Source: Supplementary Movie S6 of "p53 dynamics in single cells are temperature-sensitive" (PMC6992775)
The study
The authors use live-cell fluorescence microscopy of a clonal human A549 lung carcinoma reporter line to test whether temperature, from 33 °C to 41 °C, affects p53 levels over time in single cells, with or without DNA damage from 10 Gy X-rays. The line expresses p53 fused to the yellow fluorescent protein mVenus, and histone H2B fused to mCerulean as a nuclear marker.

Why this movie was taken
It belongs to a set of untreated and irradiated cells filmed at different temperatures after 14 h of equilibration. The movie has no detailed caption; from its place in the series it is probably the 37 °C condition, likely irradiated with 10 Gy, but both temperature and treatment are unsure. One panel, one green channel, presumably p53-mVenus (brighter means more p53 reporter); the H2B marker does not appear to be shown. Widefield, 20× objective, one image every 15 min; 97 frames fit 24 h. No clock or scale bar is visible.

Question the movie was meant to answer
Does the p53 signal in individual cells change over about a day under this condition, and if so, how and how similarly between cells?

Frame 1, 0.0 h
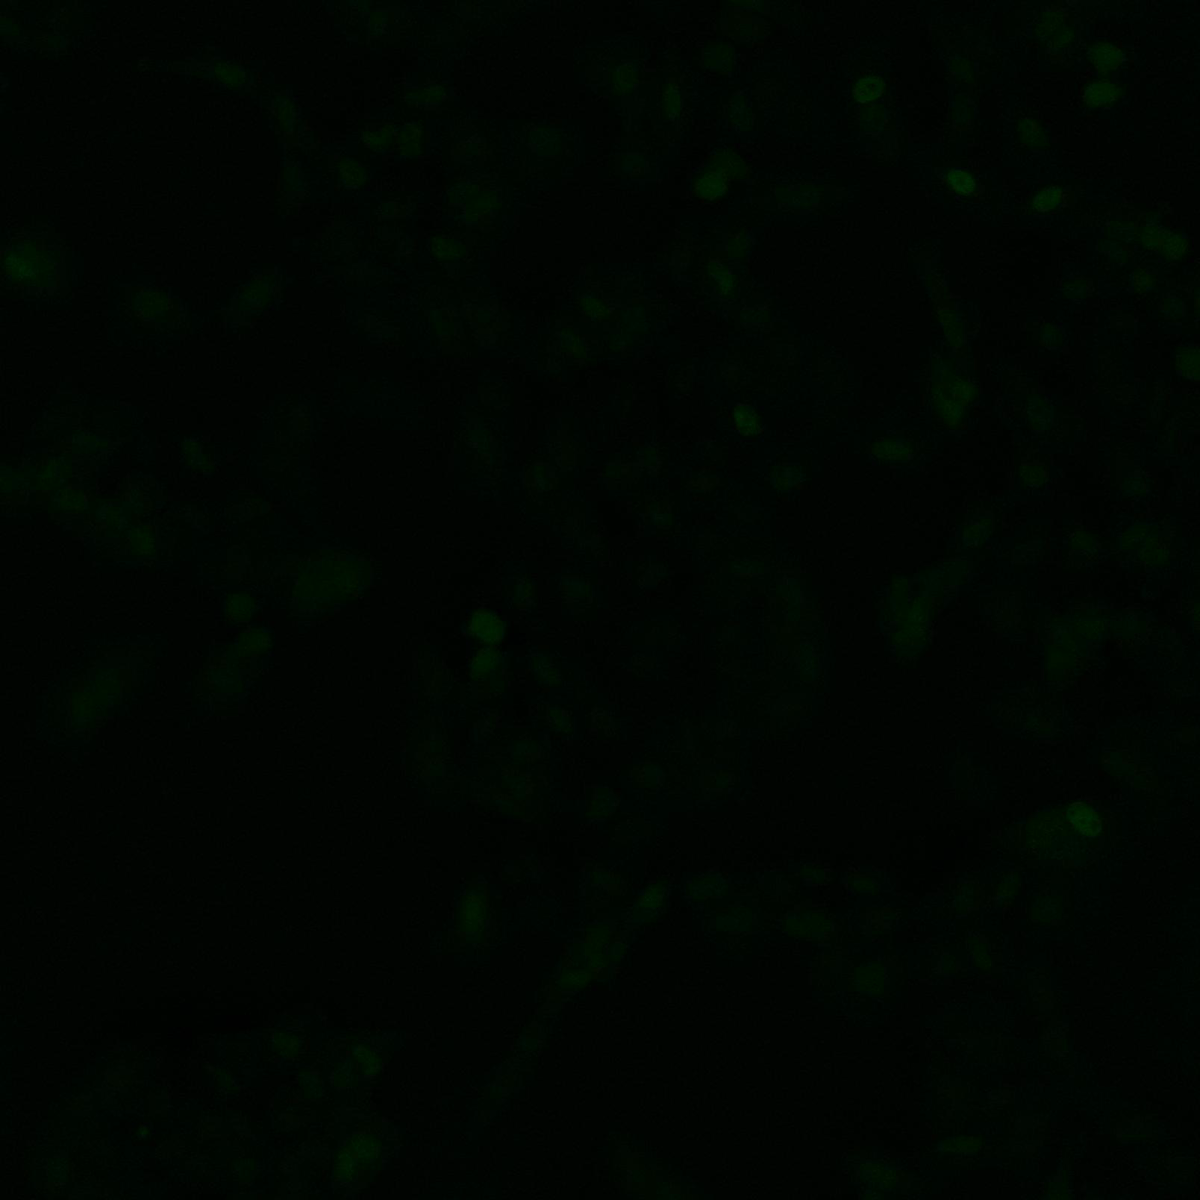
These A549 lung carcinoma cells carry wild-type p53, the transcription factor that couples DNA damage to arrest, repair or death. In unstressed cells, p53 is made continuously, but its target gene product MDM2 ubiquitinates it and sends it to the proteasome, so levels stay low. In other work, double-strand breaks activate ATM and Chk2, which weaken this degradation; p53 accumulates, induces MDM2 and Wip1, and is pulled down again, giving pulses roughly every 5 to 6 hours. A 10 Gy dose would make hundreds of breaks per cell. The experiment asks whether this feedback loop behaves differently as temperature shifts its synthesis, degradation and signalling rates.

At this moment most cells hold little p53-mVenus: the patches and strands of cells are barely above background, as expected if MDM2 is keeping p53 low or a damage response has not yet built up. A scattered minority already has distinctly brighter nuclei, and in one the signal exceeds that of its surrounding cytoplasm and is interrupted by darker spots, probably nucleoli. These cells may be in spontaneous p53 pulses, perhaps from replication-associated damage, or may differ in reporter expression or rounding. One frame cannot separate these, nor reveal whether the cells were irradiated.

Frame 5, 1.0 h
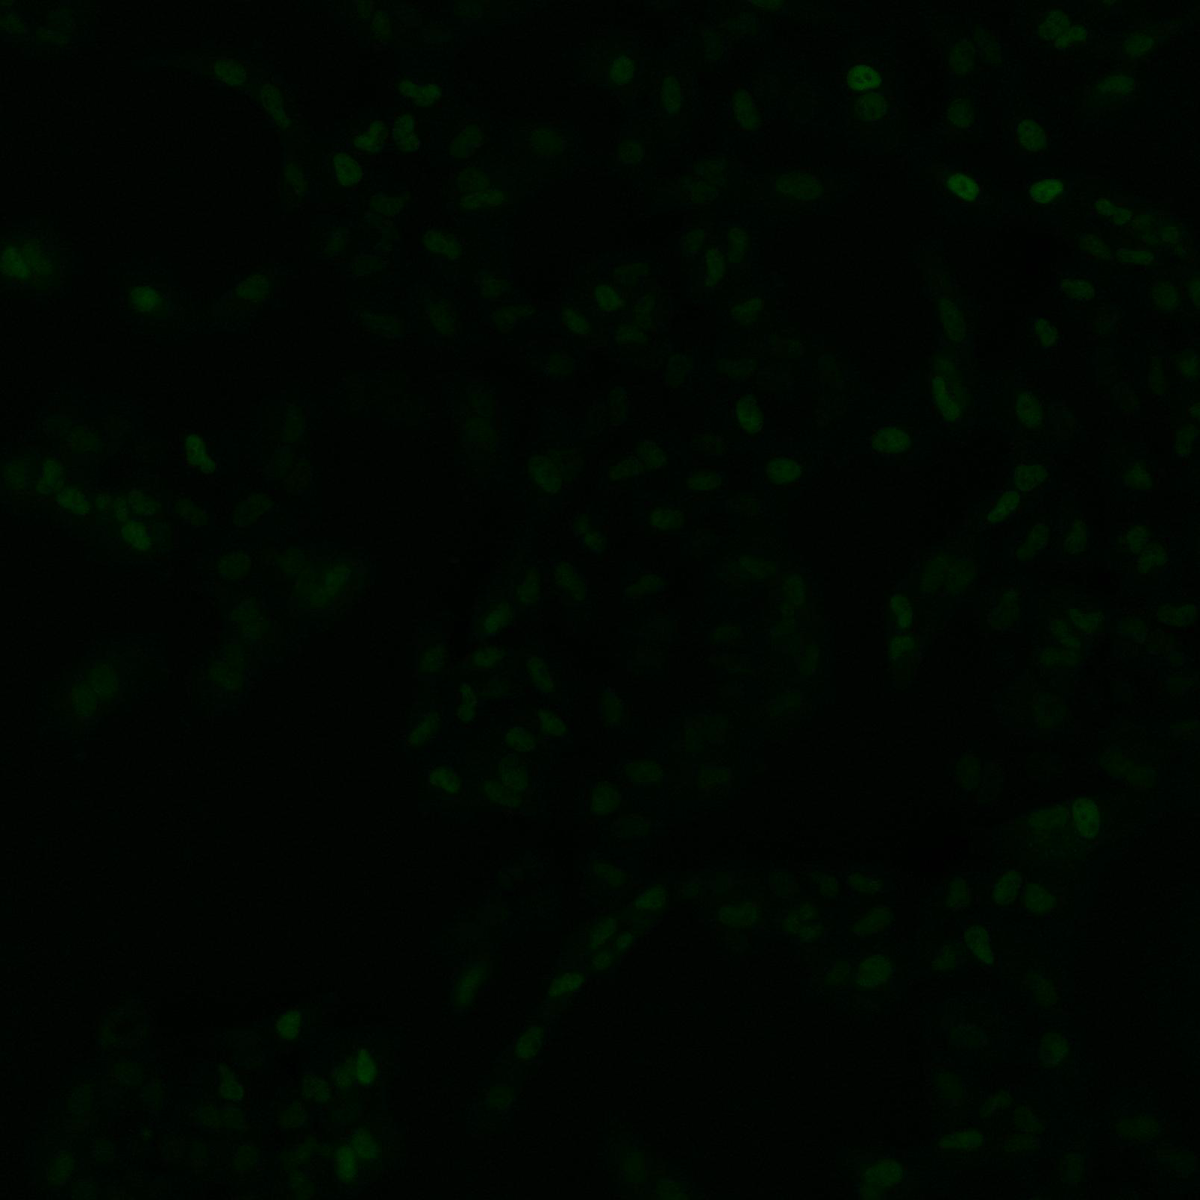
Most cells are now accumulating p53 in their nuclei, as expected when MDM2-driven degradation is blocked while synthesis continues. The p53-mVenus signal climbs steadily from the first images, and about nine in ten nuclei that can be followed have gained more than a fifth by 1 h. Focus sharpens too, but the total light from every colony rises, so the gain is mostly real.

Spontaneous pulses would start at scattered times. So many cells rising together points to a shared trigger and makes recent irradiation more likely: ATM/Chk2 signalling would stabilise p53 in every damaged cell at once. The shared timing contrasts with uneven levels, perhaps because cells differ in break number, MDM2 or reporter expression.

The early bright minority was mixed, so my pulse explanation cannot cover it all. Some cells keep rising, but the two touching, rounded cells in the central colony dim and spread over the next half hour or so while staying side by side. They are probably sisters finishing a division that began before filming, their reporter looking bright only because the cells were compact.

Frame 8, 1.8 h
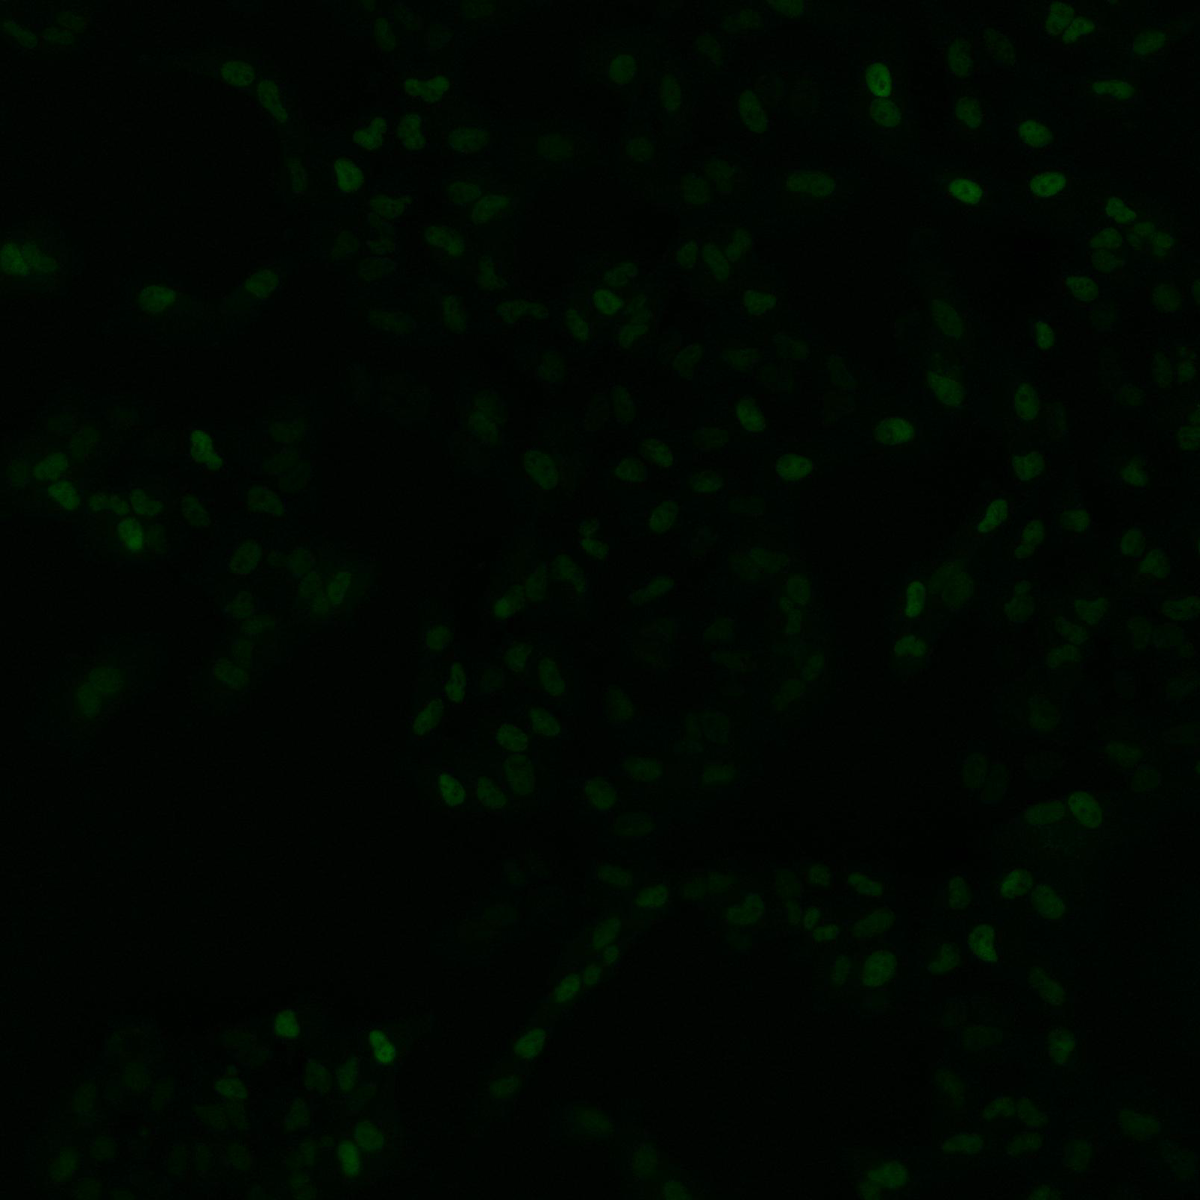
Most cells are still in the rising phase of p53 accumulation, and dim and bright cells rise together. Between 1.0 and 1.8 h about 70% of nuclei gain more than a fifth in p53-mVenus and hardly any lose it. The gain is close to proportional, about a quarter of the starting level in faint and bright nuclei alike, so the brightest cells add most in absolute terms and the spread between cells widens slightly. Proportional growth is what one expects if the same block on degradation acts on cells that make p53-mVenus at different rates.

The reporter remains concentrated in nuclei, where p53 binds DNA, and darker spots, probably nucleoli, show in more of them, partly through sharper focus.

No coordinated decline is visible yet. That fits the delay built into the loop: p53 must switch on MDM2, whose transcript and protein must accumulate before degradation can overtake synthesis. In other damaged cell lines, the first peak comes roughly 2 to 3 h after irradiation, so this timing is compatible with a first pulse but cannot distinguish it from a sustained rise.

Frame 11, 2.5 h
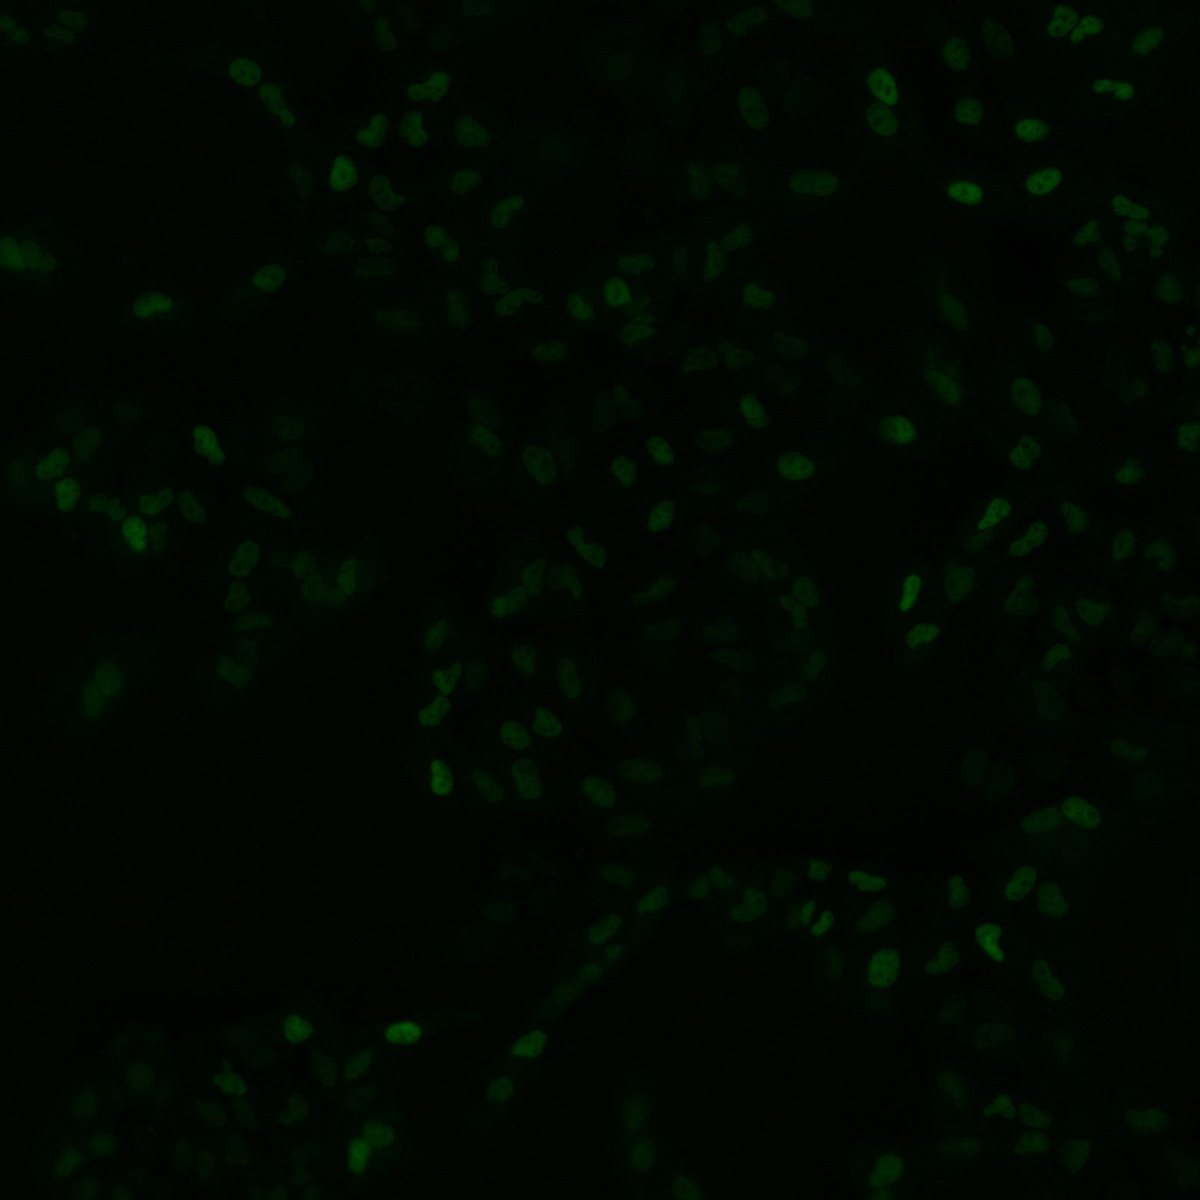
The population has largely stopped gaining p53 and its cells are beginning to diverge, as expected if MDM2-driven degradation is catching up with synthesis at different times in different cells. Between 1.8 and 2.5 h roughly half the nuclei barely change in p53-mVenus and about one in ten already dims, including several near the top. The lower right colony lags: most of its nuclei still gain, as does one at the lower edge of the central colony.

Without stabilising signals, p53 can be degraded within tens of minutes, so the losses could be the first declines of a pulse. One nucleus in the strand beside the gap blurs into a smear between about 2.0 and 2.5 h, but the strand as a whole keeps its total p53 signal, so there the cell is more likely lifting or thickening than losing p53. A peak is plausible but not yet shown.

The cells remain motile: at the tip of the lower colony, a p53-rich cell moves outward with a thin process extending into the gap, so high p53 has not immobilised it.

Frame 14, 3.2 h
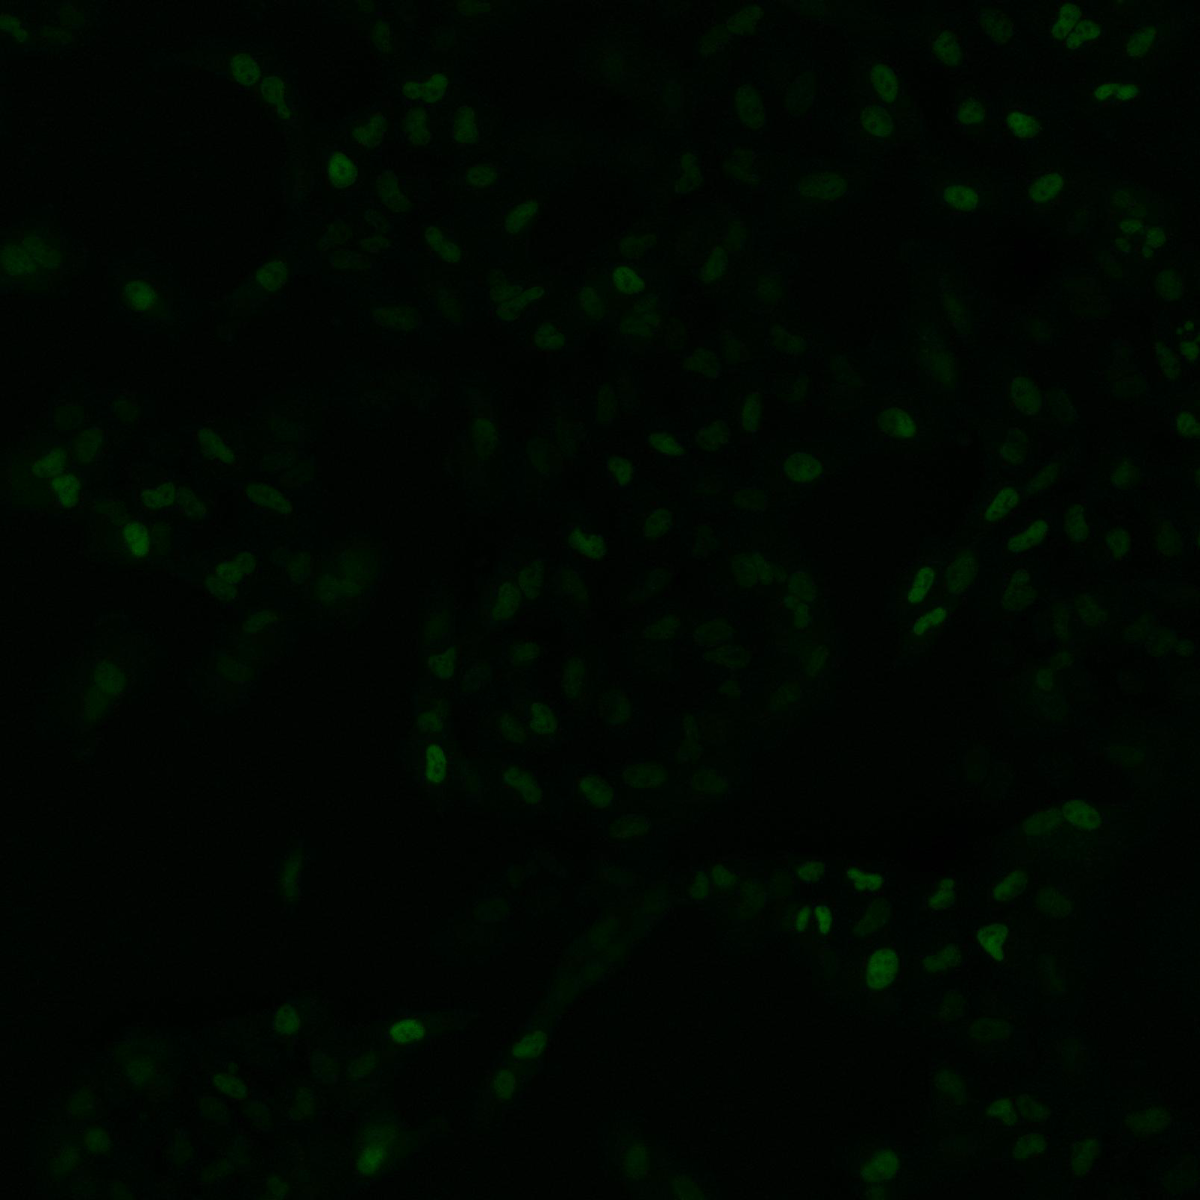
Many cells have now passed from accumulating p53 to losing it, as expected if newly made MDM2 is outpacing p53 synthesis. Between 2.5 and 3.2 h about 40% of nuclei lose more than a sixth of their p53-mVenus and only about one in eight gains that much. The total light from most colonies peaks near 2.5 to 3 h and then falls, so defocus cannot explain the decline; some brighter nuclei dim but keep crisp outlines. Even the blurring strand beside the gap now loses total signal, so degradation has begun there as well.

The decline is uneven. The lower right colony is still near its own peak, with a wedge-shaped nucleus staying bright and a large oval one still gaining, and the p53-rich cell at the lower colony's tip also stays bright. Bleaching should dim all cells proportionally, so this contrast favours differences in degradation timing or residual damage signalling. The timing fits the falling side of a first pulse; only a later rise would show repeated pulsing.

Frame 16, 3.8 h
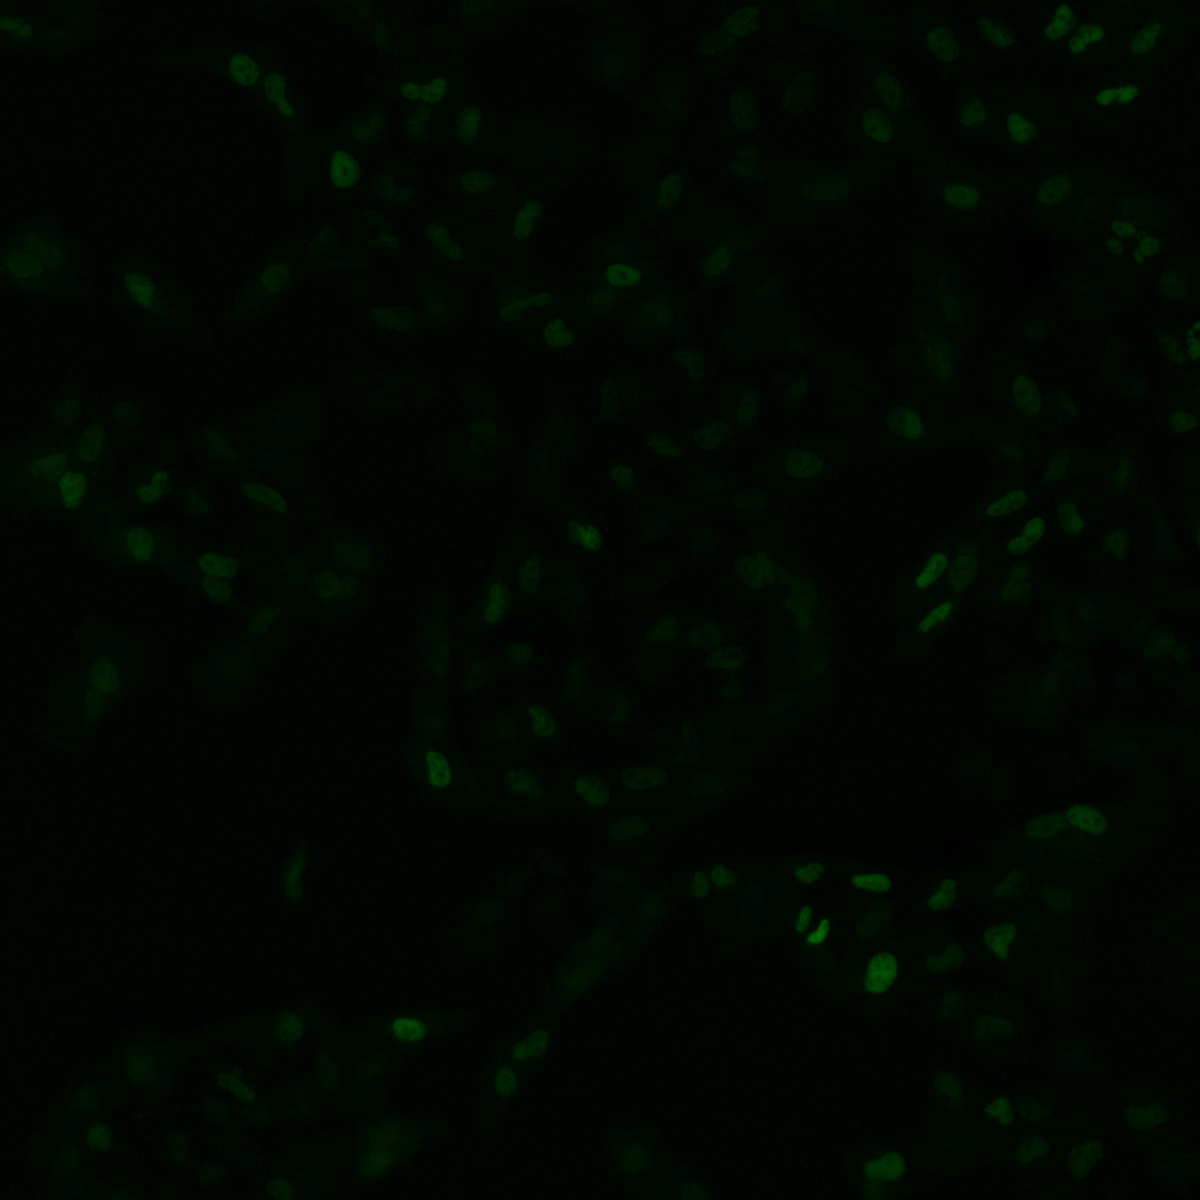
The fall in p53 now reaches cells that had held out, so degradation is probably overtaking synthesis at different times in different cells rather than sparing some. About 40% of nuclei lose p53-mVenus between 3.2 and 3.8 h and few gain. The wedge-shaped nucleus in the lower right colony, still bright at 3.2 h, loses about a third by 3.8 h, and a neighbour near the gap fades almost to background. In the upper right, several bright oval nuclei dim in steps, while many central-colony nuclei become barely distinguishable.

A minority not only resists but is still accumulating p53: the large oval nucleus near the wedge gains steadily, and the brighter of two small adjacent nuclei has nearly doubled since about 2.8 h. The elongated cells lining the gap hold steady. The uneven small pair may be recent sisters, but no division was seen. Slower MDM2 build-up or stronger damage signalling could prolong the rise here; compact, thick nuclei could also look brighter at equal p53.

The spread in switch-off times already exceeds that of the shared rise, as variable feedback delays would produce. No dimmed cell clearly rises again yet.

